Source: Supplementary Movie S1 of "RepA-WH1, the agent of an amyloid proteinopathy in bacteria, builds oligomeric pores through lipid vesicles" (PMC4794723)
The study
The authors work with RepA-WH1, an amyloid-forming domain of a bacterial plasmid replication protein, used as a model of amyloid disease in E. coli. Here they mix purified protein with artificial lipid vesicles to study how it interacts with membranes. There are no cells in the movie.

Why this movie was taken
It is part of a single-vesicle assay on giant unilamellar vesicles (GUVs), according to the paper made of POPC:POPG (1:1), a neutral and an acidic phospholipid. Green is calcein, a soluble fluorescent dye loaded inside the vesicles. Red is the added protein, His6-tagged RepA-WH1 with the A31V mutation (which favours aggregation) fused to mCherry, 0.4 µM. Companion movies use the untagged protein and His6-mCherry alone. Single panel, confocal sections, one image every 4 s; no clock is printed and many movie frames are repeats, so total time is unsure. Scale bar 50 µm. The movie was identified from its caption and file order; the untagged-protein movie could look similar.

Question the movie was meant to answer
How do the red protein signal, the green dye and the vesicles themselves behave over time after the protein is added?

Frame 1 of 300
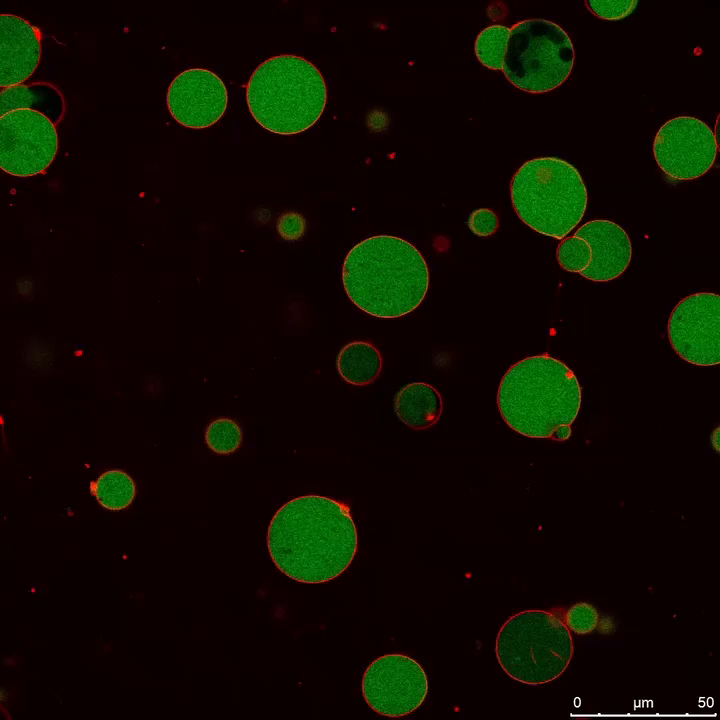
These are giant unilamellar vesicles: each is a single closed lipid bilayer, the largest about 30 µm across, with no cytoskeleton or repair machinery. An intact bilayer is almost impermeable to calcein, a small charged dye, so calcein retention reports whether the membrane stays sealed. Pores or transient defects should let the dye drain while the vesicle keeps its shape, whereas rupture should release it at once and destroy the vesicle. The mCherry tag shows where RepA-WH1(A31V) goes.

The protein has already reached the membranes, so this frame is not a protein-free baseline. mCherry outlines nearly every vesicle while the surrounding solution stays dim, which means the protein is concentrated at the bilayer. Attraction to the acidic POPG headgroups probably drives this; in other work, vesicles with acidic phospholipids promote RepA-WH1 aggregation and membrane insertion [PMC7329326]. The His-tag may help, but in the companion movie His6-mCherry without WH1 leaves the vesicles uncoated, so the tags alone do not explain the rims. Several vesicles carry brighter mCherry patches, and bright specks lie between them; these could be protein assemblies or protein-coated lipid fragments.

Most vesicles remain round and full of calcein against a dark exterior, so binding has not yet caused general leakage. A few intact-looking ones hold much less dye, through either early leakage or poor loading, which one frame cannot separate. The dark compartments inside one vesicle are probably enclosed smaller vesicles that lack dye.

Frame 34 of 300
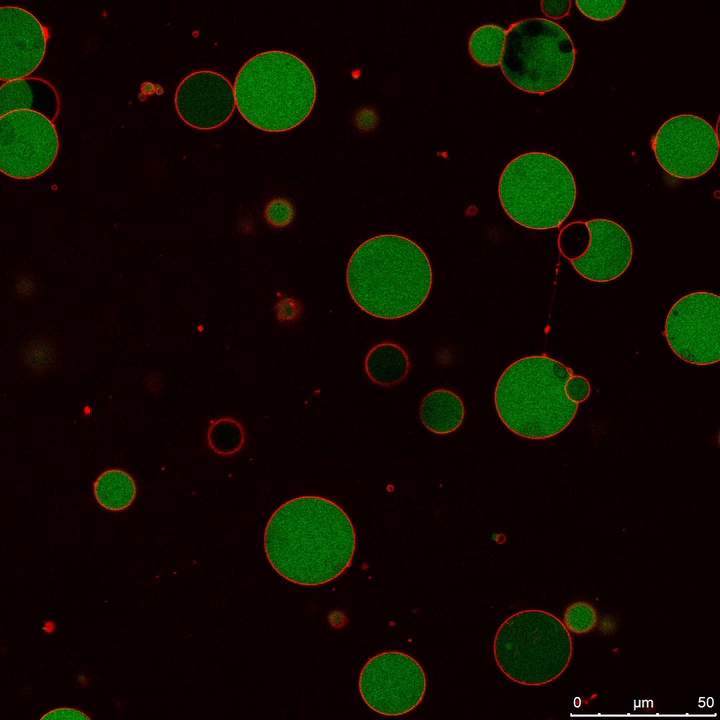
The protein-coated membranes are now starting to leak, one vesicle at a time. Beside a large vesicle that stays full, a medium one holds its calcein at first, then dims over several images to about a third of its load. Two smaller vesicles go from full to nearly empty within about 8 s, one of them still pressed into a neighbour that keeps its dye. All three keep their outlines and mCherry rims, so the dye escapes through pores or transient defects rather than rupture. Bleaching would dim the neighbours too. The staggered onsets suggest a rare local event, perhaps protein assembling into a permeabilizing structure. A small mCherry speck docks on one of the fast-emptying vesicles before it leaks, but a vesicle nearby carries a larger patch from the start and stays full, so visible specks do not predict leakage. Small vesicles have less dye to lose per unit of membrane, which may explain their faster emptying.

One of the initially dim vesicles fades further, so it is leaking slowly. The teardrop-shaped vesicle rounds up. A thin, beaded mCherry-coated strand, probably a membrane tether already partly visible at the start, joins the lower large vesicle to the drained small one beside the teardrop.

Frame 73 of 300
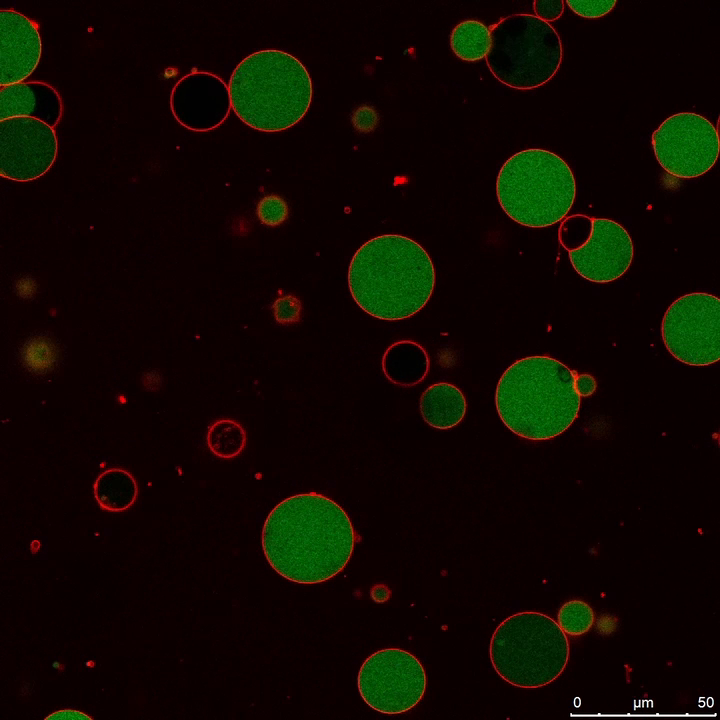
Leakage spreads to more vesicles, including large ones, but each still empties on its own schedule. The small isolated vesicle at left stays full, then loses nearly all its calcein in about 24 s. The large one with dark compartments follows, and two already dim vesicles finish draining. All keep round, mCherry-coated outlines, again indicating permeabilization without rupture. The lowest vesicle in the left-hand cluster loses half its dye in about 16 s, then slows abruptly. A single set of stable pores would give a smooth decay, so most of its openings probably closed. The dim vesicle at lower right is different: it fades no faster than full ones, as bleaching would produce, so it was probably poorly loaded and is still sealed. The large vesicle near the top loses about a quarter of its dye in the last few images, so it too is now leaking; its brief dye–rim mismatch reflects movement or frame blending.

The mCherry rims strengthen, even on a vesicle that was already empty, so protein is still accumulating. That vesicle now shows small mCherry-lined structures inside, absent while it was full. They are possibly inner vesicles reached by protein, or inward membrane folds. The tether becomes faint, probably by drifting out of focus.

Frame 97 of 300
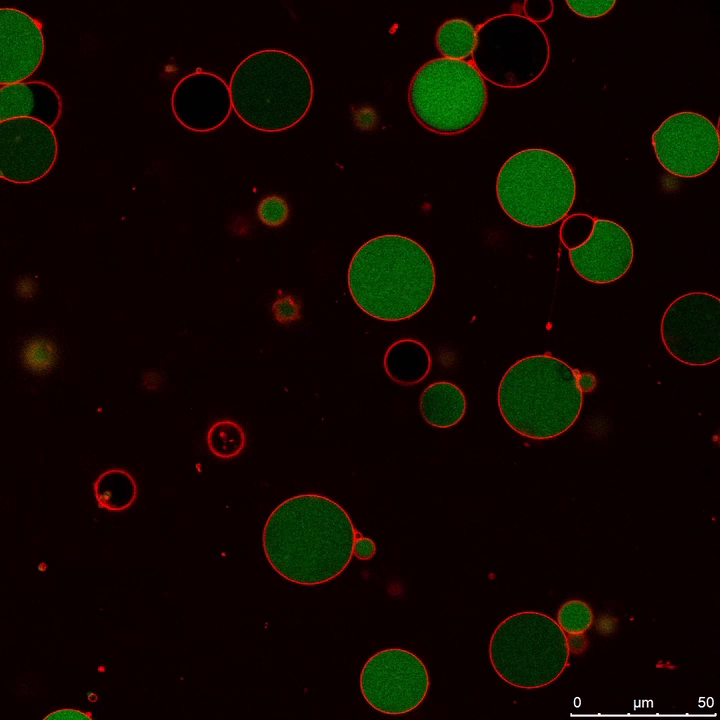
Leakage now reaches more of the large vesicles, and it is gradual. The one beside the long-empty vesicle at upper left, already leaking, and the one at the right edge, nearly full at first, both dim steadily and end with about a fifth of their calcein, still round and rimmed by mCherry. Each takes roughly a minute to drain. This graded loss fits a small total pore area draining a large volume, or defects that open and close. The vesicle with dark compartments and its small neighbour at the top finish emptying. Two large vesicles in the lower half begin to dim near the end, while others beside them stay full, so bleaching alone cannot explain it. The half-drained vesicle in the left-hand cluster keeps fading slowly, so its membrane is not fully resealed.

A full, mCherry-coated vesicle drifts into focus against the upper cluster; its apparent dye–rim gap probably reflects its curved, moving wall near the focal plane. Its retained dye shows again that protein binding need not mean immediate leakage.

The mCherry-lined structures inside the drained lower-left vesicle look more compact. The tether is clear again, running through a bright mCherry bead, so its fading was a loss of focus.

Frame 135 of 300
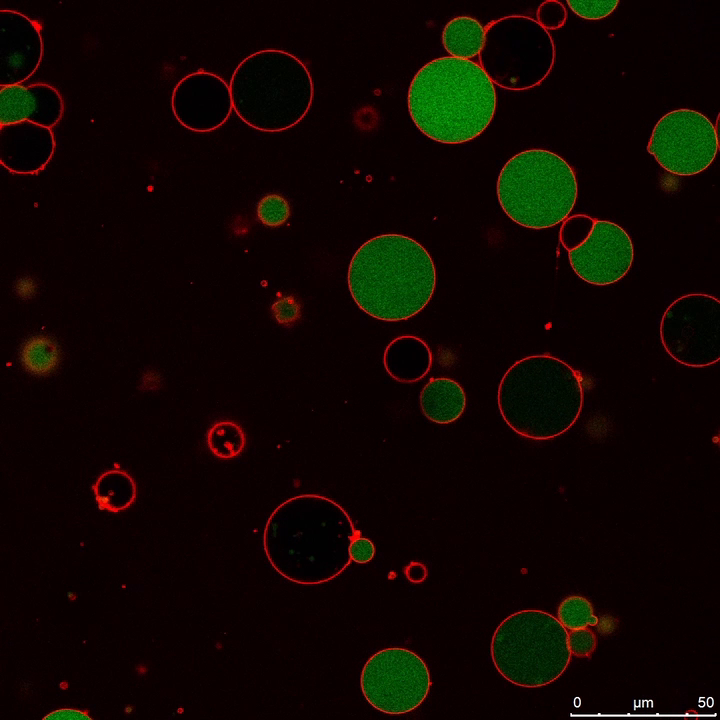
Pores or defects are opening in still more of the large vesicles, and leak rates differ widely between vesicles of similar size. The large one at lower left-centre loses most of its calcein early in the interval, whereas its similarly sized counterpart to the upper right dims steadily and only ends nearly empty. The upper-left edge vesicle starts later but empties in about half a minute. These stay round and mCherry-rimmed, so the rates probably reflect different total pore area or open time. The lower vesicle of the left-hand cluster, long leaking slowly, suddenly loses its last fifth of dye within about 8 s while its wall flattens against its neighbours. Its openings probably enlarged or reopened as adhesion pulled on the membrane. The partly filled lower-right vesicle still shows no leak of its own.

Drained vesicles now reveal tiny calcein-bright spots, probably sealed inner vesicles previously hidden by lumenal dye. Small mCherry spots appear inside too, so some protein may have entered, though the drained lumens stay darker in mCherry than the bath: free protein has not equilibrated as the dye has. A bright mCherry patch builds up where the fast-draining vesicle meets a small neighbour, yet that neighbour keeps its dye: accumulation at a contact does not by itself permeabilize both membranes.

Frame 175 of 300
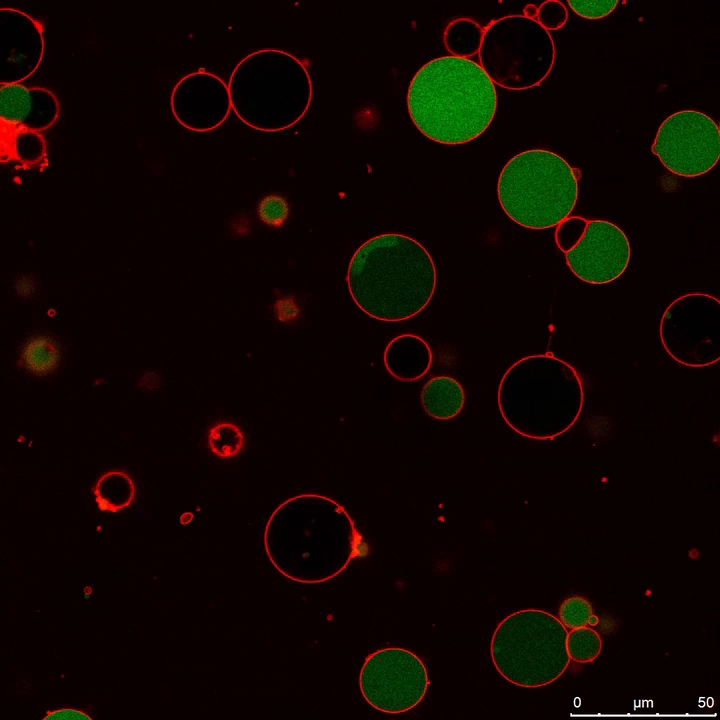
The protein-coated membrane now does more than leak: one vesicle appears to be collapsing. In the left-edge cluster, the already drained lower vesicle shrinks steadily as an intensely mCherry-bright mass grows beside it. Its bilayer is probably being drawn into a protein–lipid aggregate, although the mass meets the image edge and may partly have arrived from outside. The adjoining vesicle still holds its dye.

Leakage also continues without rupture. The small vesicle on the upper cluster stays full, then empties quickly while its large neighbour does not. The large central vesicle stays full until it loses most of its calcein near the end, leaving a bright crescent. Free dye would mix across the lumen within seconds, so the crescent is probably sealed inner vesicles.

At the lower-left contact, the mCherry patch expands while the small neighbour's dye-filled section shrinks and blurs. It may be getting incorporated or leaving focus, so its earlier apparent resistance may have been only temporary.

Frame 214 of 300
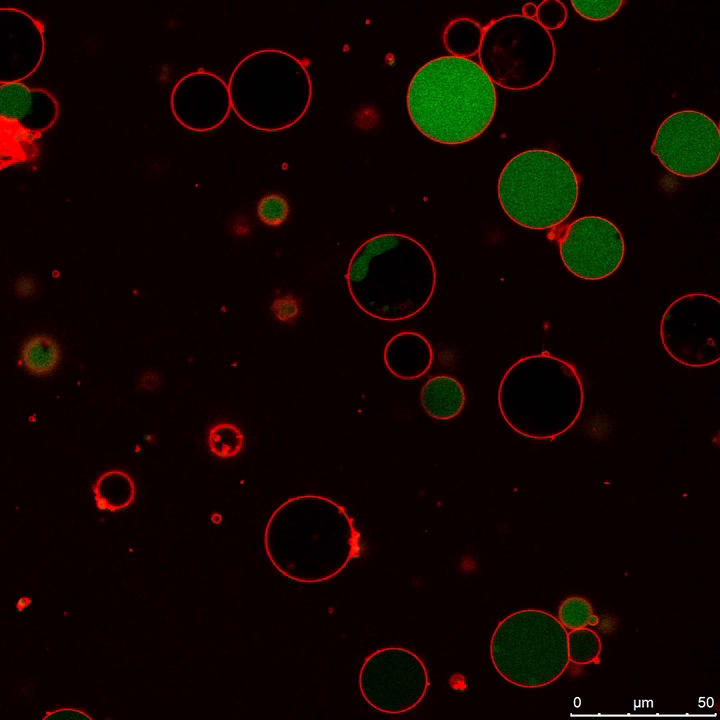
The protein-coated membranes are now collapsing in a second place, and both losses involve vesicles that had already drained. Between two full vesicles, a small empty one, stable in size until just before, collapses at an accelerating pace into a mCherry-bright clump in under 30 s; its wall thickens and beads as it shrinks. The neighbour it indented rounds up and shifts toward it while keeping its dye. At the left edge, the shrinking vesicle disappears into the mCherry mass. Bilayer is probably being folded into protein–lipid aggregates at these contacts, while adjoining membranes stay sealed. Most drained vesicles remain round, so leakage need not lead to collapse.

The large central vesicle finishes draining, but its crescent keeps its calcein, strengthening the case for a sealed inner compartment; its parting and rejoining probably reflects one curved body moving through the focal plane. Near the end, small mCherry rings appear along its wall, and the former dark compartments in the upper cluster gain mCherry outlines. Protein has probably entered both drained vesicles and bound membranes inside. The bottom vesicle dims steadily to near-empty, and a small vesicle at lower right loses about half its dye while its neighbours change little.

At the lower-left contact, the small neighbour's dye is almost gone and a beaded mCherry patch remains, favouring incorporation or leakage, though defocus is still possible.

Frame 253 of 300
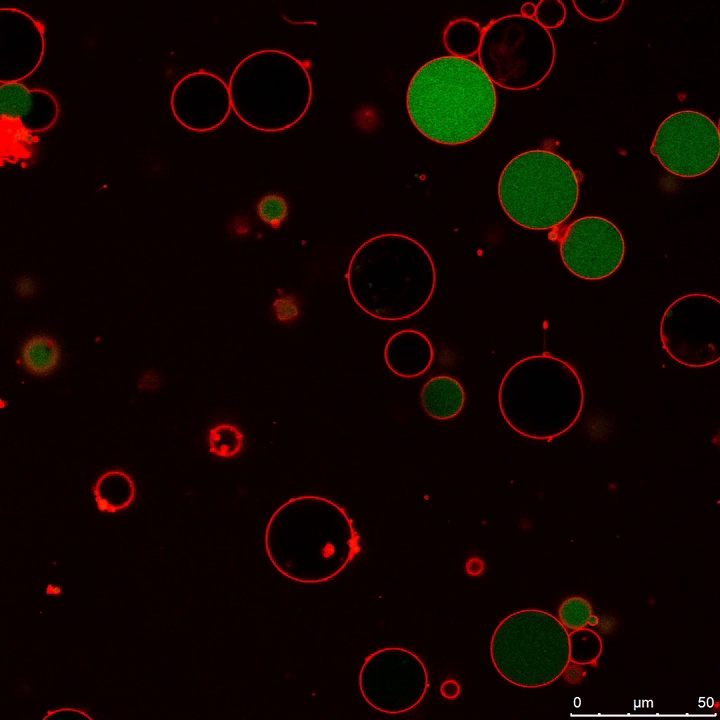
The last vesicles that will visibly drain in this interval do so, while protein-coated membrane becomes prominent inside those already emptied. The top-edge vesicle goes from full to nearly empty in about half a minute, the small one at lower right finishes the loss it had begun, and the bottom vesicle fades further. All keep their outlines.

Inside the drained central vesicle, the mCherry rings gather with tiny dye-filled spots along one wall. The former dark compartments in the upper cluster become more clearly outlined. In the lower-left vesicle, a small mCherry ring is joined by a larger one, and a bright clump ends near the rim's beaded patch. Protein has probably passed the leaky outer membranes and coated enclosed vesicles, which then stick together; inward folding is a possible alternative for the newly seen rings.

The calcein crescent in the central vesicle shrinks toward the wall and disappears. It keeps most of its brightness as its section narrows, then blurs, which fits movement out of focus better than leakage.

Several coated vesicles remain full, including the one touching the left mCherry mass, and no new collapse is visible. Binding and leakage are therefore still separated by a widely variable delay.

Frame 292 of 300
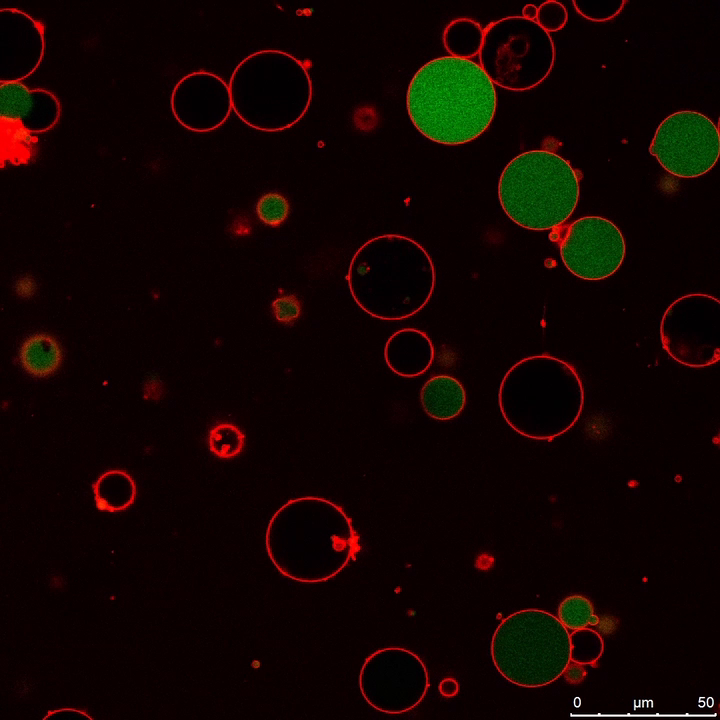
Leakage has nearly stalled: no calcein-filled vesicle empties in this interval, and no new collapse appears. The remaining full vesicles keep both dye and mCherry rims, and the lower-right one still holds its partial load. Bound protein is therefore not sufficient for leakage on this timescale. The survivors may lack a rare assembly event or enough protein, or have multilamellar walls.

Inside the drained central vesicle, a small dye-filled compartment comes into focus near the wall, carrying mCherry spots. At least one inner vesicle has therefore stayed sealed. The spots hint that protein has reached it, perhaps through the outer membrane's pores, without releasing its dye.

Protein keeps building up on other internal membranes. In the upper cluster, the former dark compartments brighten strongly into a network with a distinct ring. In the lower-left vesicle, coated internal membrane drifts through focus and ends against the beaded rim patch, consistent with protein-mediated adhesion. The tether still rises from its lower vesicle through the bright bead, though the vesicle near its upper end has collapsed.

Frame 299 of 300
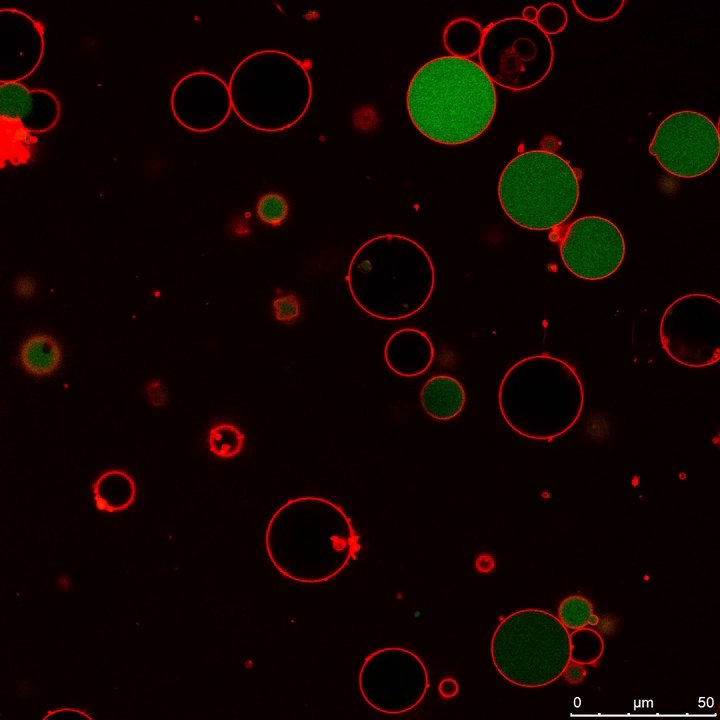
The system has nearly settled into a mixed end state: no vesicle empties or collapses in this short interval. The full vesicles still hold calcein behind mCherry-coated membranes, and the partly filled one at lower right stays partly filled. So few events in so short a time cannot show that the survivors are permanently resistant, only that leakage is rare or has stopped in them.

Protein-coated membrane is also present inside drained vesicles. The one in the upper cluster contains a clear mCherry ring, and the small compartment in the large central vesicle now has a partial mCherry rim around its dye. Both fit protein passing through the outer membrane's defects and binding inner bilayers, again without immediate leakage, although inward folding could also give rings. In the lower-left vesicle, the inner clump stays fixed at the rim patch, supporting stable adhesion.

Faint curved mCherry strands appear beside the drained right-edge vesicle; they may be coated membrane tethers drifting into focus.

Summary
RepA-WH1(A31V)-mCherry concentrates on the bilayers, probably helped by acidic POPG, and the vesicles become permeable one by one. The file holds 100 distinct images, each shown for three frames, so at 4 s per image it covers about 400 s; the interval since protein addition is unknown. At frame 1, mCherry already coats most vesicles, yet most remain full of calcein. By frame 34, a few smaller vesicles have drained. Leakage reaches large ones from about frame 62, and the last clear emptying ends near frame 245. Of 25 vesicles followed, 17 emptied and 8 kept their dye; size does not separate the groups. Most of the loss takes from 8 s in the smallest to about 100 s in one of the larger, while mCherry rims strengthen. Most drained vesicles stay round, so pores or transient defects explain the loss better than rupture. Between frames 135 and 214, two drained vesicles collapse into mCherry-bright masses beside neighbours that keep their dye. mCherry-lined structures appear inside some drained vesicles, from about frame 53 in one and later in others. By frame 299, most survivors are 20–35% dimmer than early on, mainly through bleaching if size-independence is a guide. One late arrival hardly dims, so slow leakage is not excluded.

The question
MCherry is already on the membranes at frame 1, brightens there and builds local patches. Calcein is lost asynchronously, while most vesicles keep their shape; two clearly collapse after draining, and some never drain. The movie answers this descriptive question clearly: compare frames 1, 73, 175 and 299 for leakage, and 135 with 175 and 214 for collapse. Whether the protein causes the leakage needs the companion movies. With His6-mCherry alone, vesicles gain no mCherry rim and keep their calcein over about 13 minutes; with the untagged WH1 fusion most of them drain. So WH1(A31V) is needed and the His-tag is not, though different vesicles and protein levels limit comparison of rates. Other work describes annular oligomeric pores of RepA-WH1 in acidic vesicles [PMC7329326] and leakage without lysis [PMC5378768]. This movie alone cannot identify the permeabilizing structure or show that mCherry patches are amyloid.

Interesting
1. Protein probably passes through the leaky outer membrane, more slowly than calcein. Internal mCherry structures appear only after the surrounding vesicle has drained, including on compartments that were dark and unlined at frame 1. Yet drained lumens stay darker in mCherry than the bath. In the untagged movie, lumens exclude mCherry until calcein is being lost, then fill over minutes. Confidence is fairly high for entry, low for pore size. Add differently sized fluorescent dextrans outside, and label inner and outer vesicles with different lipid dyes.

2. Contacts may drive collapse. The small drained vesicle wedged between two full ones keeps a steady size, then becomes an mCherry-bright clump in under 30 s (frames 170–194). Protein may bridge bilayers and fold or pull in membrane. I am fairly sure of the collapse, less of the mechanism. Image labelled lipid in 3D and compare paired with isolated vesicles.

3. Some leaks slow and restart. The lower vesicle of the left-hand cluster loses half its dye in about 16 s (frames 50–65), leaks slowly for over a minute, then loses the rest in about 8 s near frame 125, just before it collapses. Openings that close and reopen would explain this; confidence is moderate, from one vesicle. The partly filled lower-right vesicle is not such a case: it dims no faster than full ones, and dim vesicles also occur in the uncoated control, so poor loading is likelier. Add a second external dye late and measure its entry alongside lamellarity and bound mCherry.

